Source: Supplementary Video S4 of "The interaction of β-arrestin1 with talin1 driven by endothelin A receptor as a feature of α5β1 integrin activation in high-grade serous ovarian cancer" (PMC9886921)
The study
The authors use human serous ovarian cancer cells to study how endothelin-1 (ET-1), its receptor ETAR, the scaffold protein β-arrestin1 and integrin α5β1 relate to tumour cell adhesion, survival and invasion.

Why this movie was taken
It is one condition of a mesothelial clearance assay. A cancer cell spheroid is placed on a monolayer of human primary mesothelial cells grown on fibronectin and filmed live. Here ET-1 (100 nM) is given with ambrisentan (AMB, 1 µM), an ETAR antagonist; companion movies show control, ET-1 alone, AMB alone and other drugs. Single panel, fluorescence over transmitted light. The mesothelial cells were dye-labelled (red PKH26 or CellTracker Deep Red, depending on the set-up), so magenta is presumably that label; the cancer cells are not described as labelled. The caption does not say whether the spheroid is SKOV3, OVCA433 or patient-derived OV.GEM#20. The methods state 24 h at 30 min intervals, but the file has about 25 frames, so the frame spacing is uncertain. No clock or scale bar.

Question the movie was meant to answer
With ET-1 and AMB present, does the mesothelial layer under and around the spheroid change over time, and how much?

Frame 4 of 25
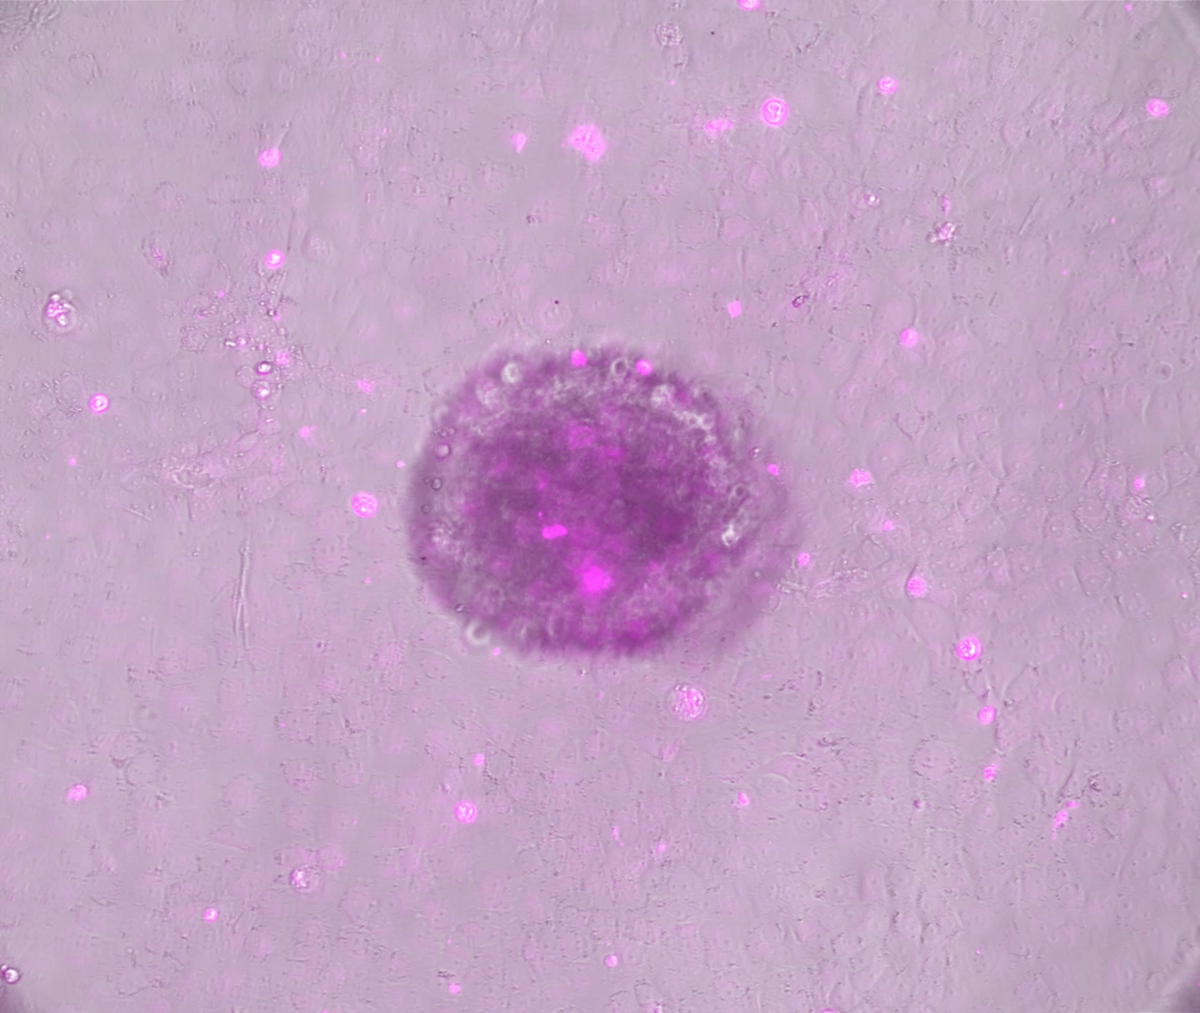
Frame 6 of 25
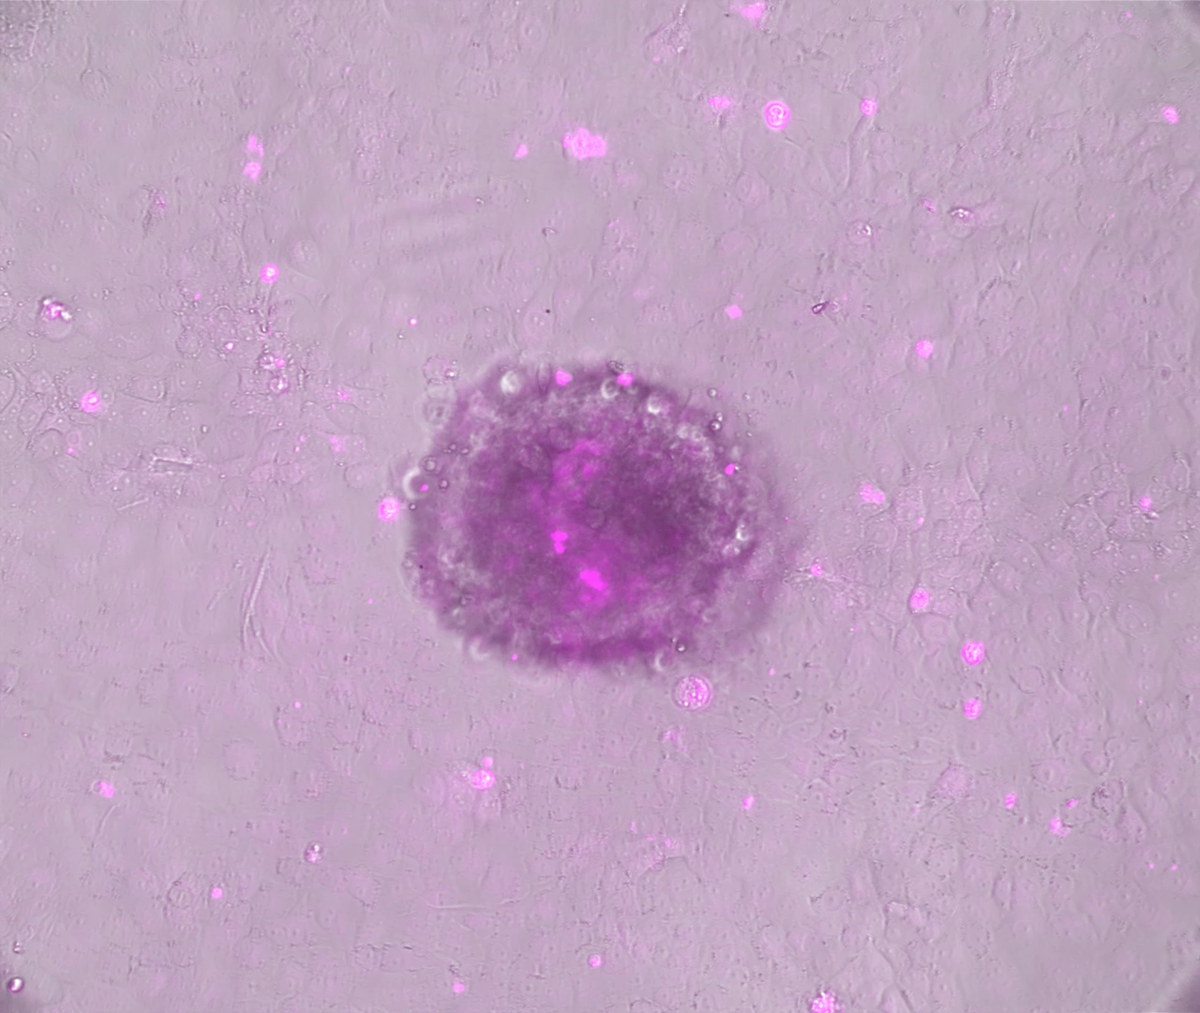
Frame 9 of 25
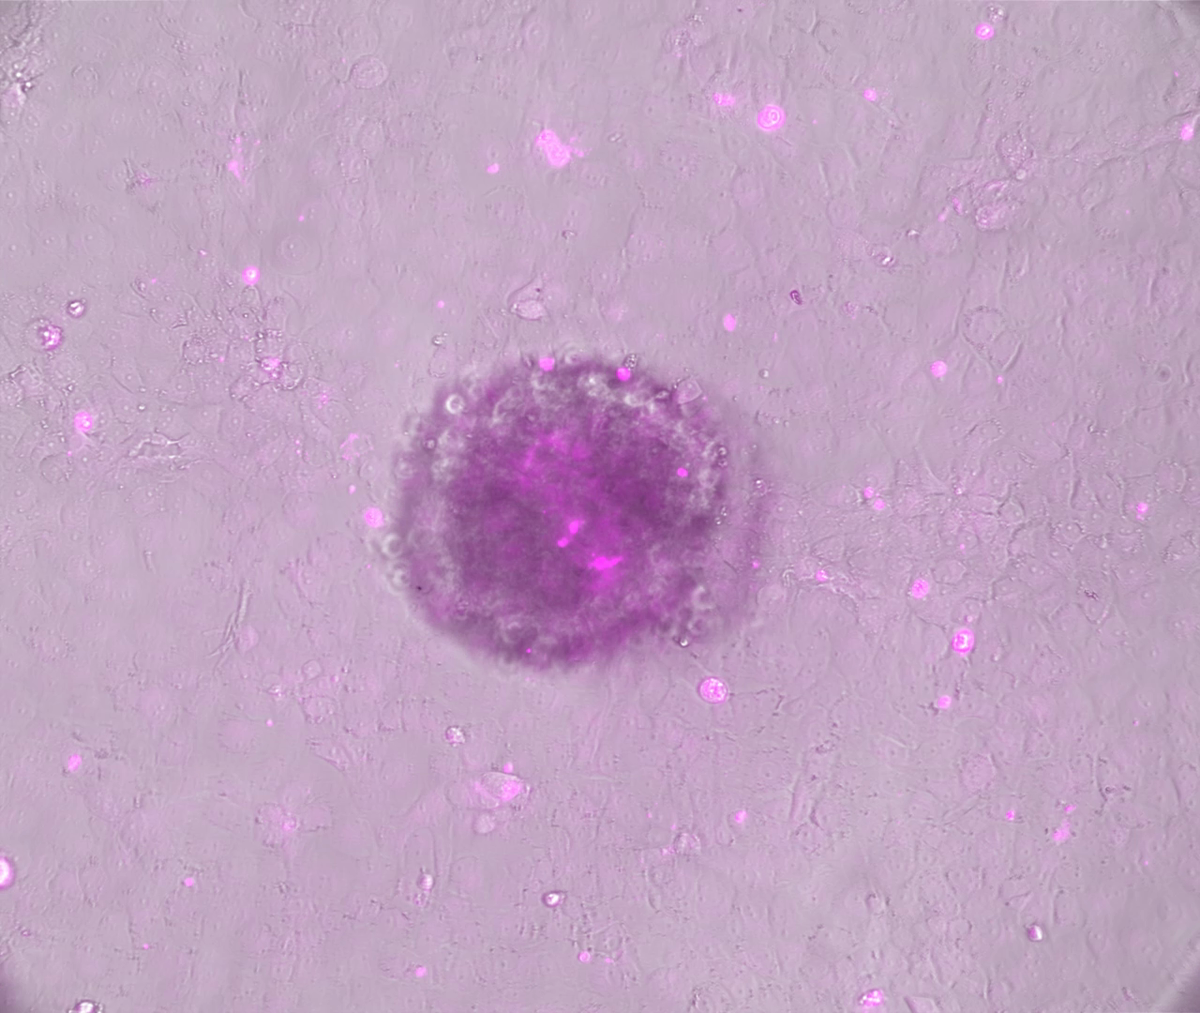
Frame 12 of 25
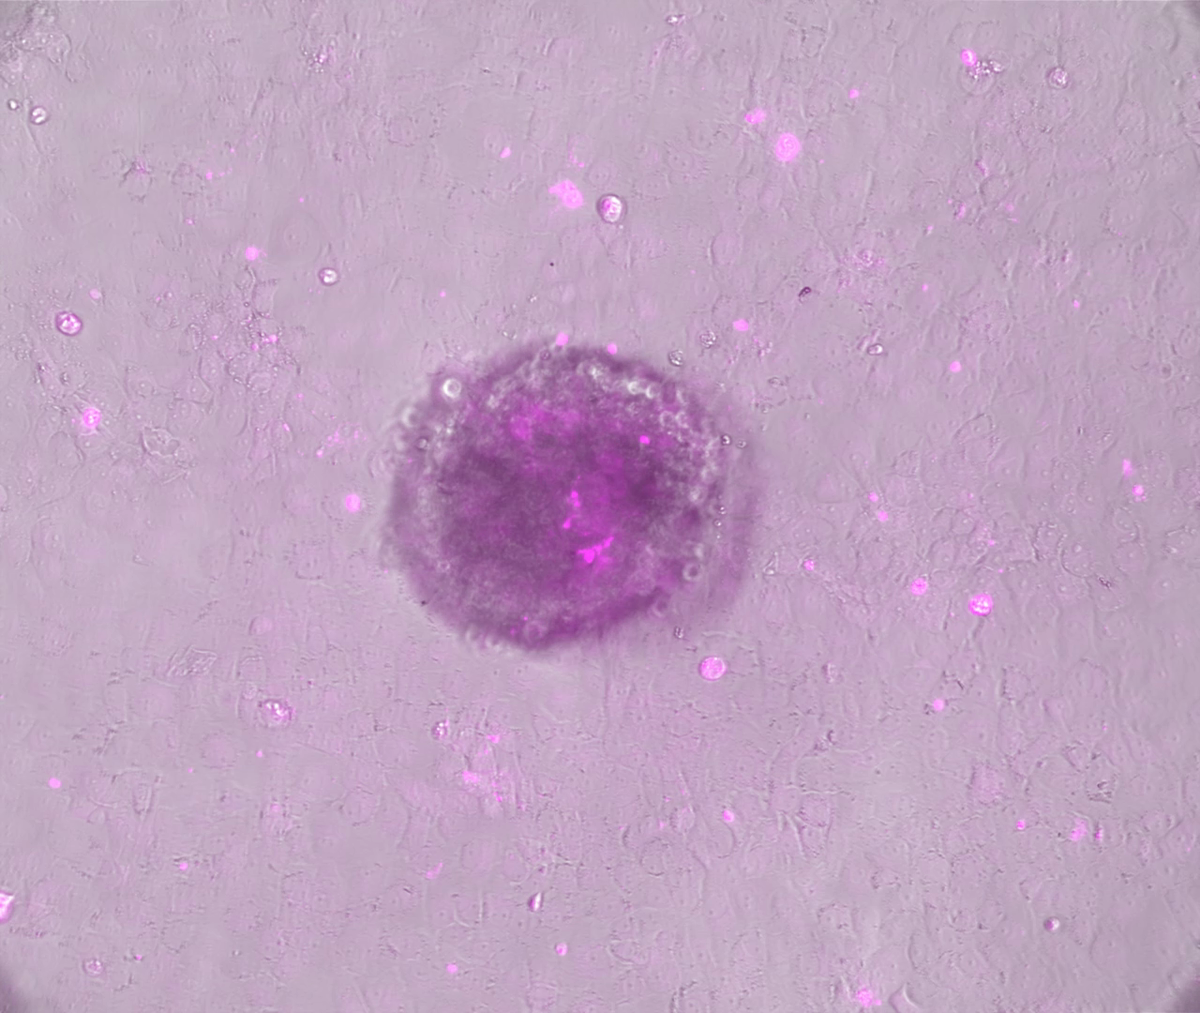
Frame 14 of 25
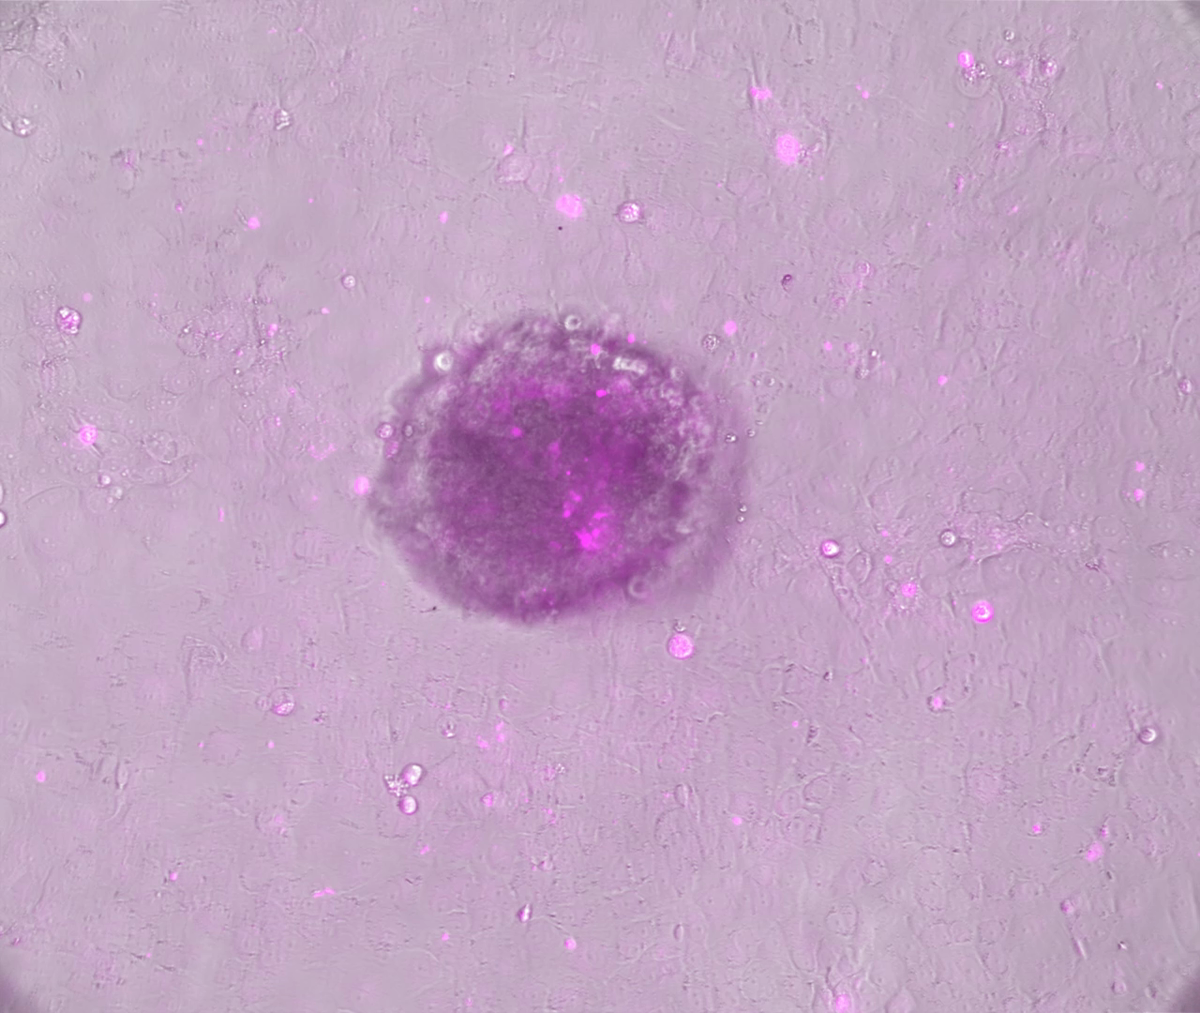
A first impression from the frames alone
A labelled body travels from the rim to the centre of the footprint, opposite to outward clearance. Seen: a compact labelled spot sits on the trailing rim in frames 1-6, is inside the rim by frames 8-9, well inside by frames 10-13 and near the middle by frames 17-21. By eye it crosses about a third of the spheroid's width relative to the spheroid, while labelled cells further out on that flank move much less. Known: clearance is usually described as mesothelial cells being pushed or pulled away from under the cluster. Inference: part of the sheet may be drawn inward under the tumour by a contracting, attached base, so holes could form by gathering cells centrally. Alternatives are a labelled cell crawling under or into the spheroid, or a cell stuck to the tumour's upper surface and carried as it rolls.

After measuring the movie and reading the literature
Labelled speck moves inward, apart from cell sheet
In one movie, one small dye-bright speck travels from the edge of a tumour ball to about halfway in; sideways it moves about four times further than the label and tumour texture around it, so it looks like a loose or crawling body and is not evidence that the cell sheet is dragged inward.

The movie asks whether mesothelium under a tumour spheroid is cleared when ET-1 is given with the ETAR blocker ambrisentan. The first reader saw a labelled body travel inward from the rim and wondered whether the sheet is being gathered under the tumour.

What could not be tested comes first: with one focal plane and no viability dye, nobody can say from this movie whether the body lies under, in or on the spheroid, or whether it is alive.

Seen: one compact speck sits at the right rim in frame 4 (1.00 radius from the centre) and lies at 0.43-0.50 radius in frames 17-21. It travels 249 px over frames 4-18, with 13 of 14 steps leftward, about 185 px relative to the spheroid. Until frame 11 no other bright spot is within 55 px. It stops in the upper half of the footprint by the edge of an opening dark hole, not at the centre.

A sheet carrying the speck should move with it. On 12 usable steps the speck moved (-209,-84) px, the surrounding label (-48,-65) and the spheroid (-55,-66). A rolling spheroid should show matching texture motion; on 10 usable steps texture moved (-44,-9) and the speck (-200,-65). The independence is therefore horizontal; the vertical part is largely shared, and two individual steps match the local texture. Spheroid texture also turns slowly clockwise, while the speck goes anticlockwise. I read it as a loose or crawling labelled fragment or small cell, at about 60%.

A weaker form of the sheet idea is left open. Label near the rim creeps inward about 1 px per step, partly because the spheroid shrinks. Two other bodies, picked because they moved inward, also approached the centre; one partly follows the label and the other does not. In the AMB+ATN161+ET-1 movie label gathers beside a hole. Against it, labelled dots outside this spheroid mostly drift outward (21 of 28 between 1.2 and 2.3 radii).

No clear repeat was found in 5 of 9 companion movies; one S8 track is comparable but unconfirmed, and the search is insensitive. One speck says nothing about ambrisentan.

The source paper measures only hole area. The nearest opened work describes mesothelial cells leaving mixed spheroids and collective inward flow at defects. What remains new is a single inward-moving body of unknown identity. A z-stack with a viability dye would settle it.

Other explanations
(a) Sheet drawn inward by a contracting base: about 15% as cause of this track. For: label at 0.9 R moves inward -1.1±0.3 px/step relative to centre, at 1.2 R -1.8±0.5 px/step in the lab frame. Two other bodies, chosen because they moved inward, also approached: B from 0.56 to 0.05 R, L from 1.17 to 0.77 R. L partly follows local label (correlations 0.44, 0.79), B does not ((60,-9) vs (3,-62)). In S8 label gathers into a strand beside an opening hole. Against: flow is more than ten times too slow; labelled dots outside the spheroid in this same movie moved slightly outward (8 of 13 at 1.2-1.7 R, 13 of 15 at 1.7-2.3 R), which conflicts with inward sheet flow; part of the inward flow is spheroid shrinkage (R 179 to 160 px).
(b) Stuck to the upper surface and carried by rolling: about 15%. For: it moves in the spheroid's direction of travel, and it shares vertical motion. Against: horizontal texture motion is only about a fifth of the speck's; top-rim bright spots do not travel with it by eye. Sharpness does not settle depth.
(c) Wrongly linked spots: about 10%, mainly at 12->13; frames 4-11 alone still give 1.00 to 0.48 R.
(d) A body crawling on the spheroid surface rather than beneath it is inside the favoured reading and cannot be separated.

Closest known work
Nearest opened: PMC12880548 (passages). Mesothelial cells inside mixed cancer-mesothelial spheroids move from inside to outside and then invade the mesothelial layer. Same: labelled mesothelial cells moving relative to a spheroid. Differs: opposite direction, cells pre-mixed into the spheroid, no ET-1 or AMB. Left as new: one labelled body going inward from the flank, identity unknown.
PMC8337086 (opened, passages): net inward or outward mesothelial flow at topological defects, with inward flow impeding clearance. Same: inward mesothelial motion. Differs: collective sheet flow; our speck is not collective.
PMC12110144 (opened, passages): spheroids push mesothelial cells apart and clear a gap. Same kind of assay; no inward bodies in the passages read.
PMC9886921 (source, opened): clearance area only.
The original myosin-force clearance paper did not come up in search and was not read.

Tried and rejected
Automatic nearest-peak tracking jumped to rim dots; replaced by hand-seeded tracking. Automatic spheroid segmentation failed in companion movies (S3 clearly wrong; duplicate frames in S1), so the companion radial tables of a check are not used. Speck sharpness as a depth test failed: the speck and outside dots both shrink as focus improves, and the outside median also falls as more small dots appear. The flat-label hole detector mixed the hole with other smooth patches. Counting long straight tracks did not single out this movie: 2 of 111 in S4, 7 of 108 in S6, 1 of 81 in S3, 1 of 155 in S8, 0 of 226 in S1 and 0 of 162 in S2; links were not checked. Repeated frames (about 5 copies each) were found in S1, S2 and S8.

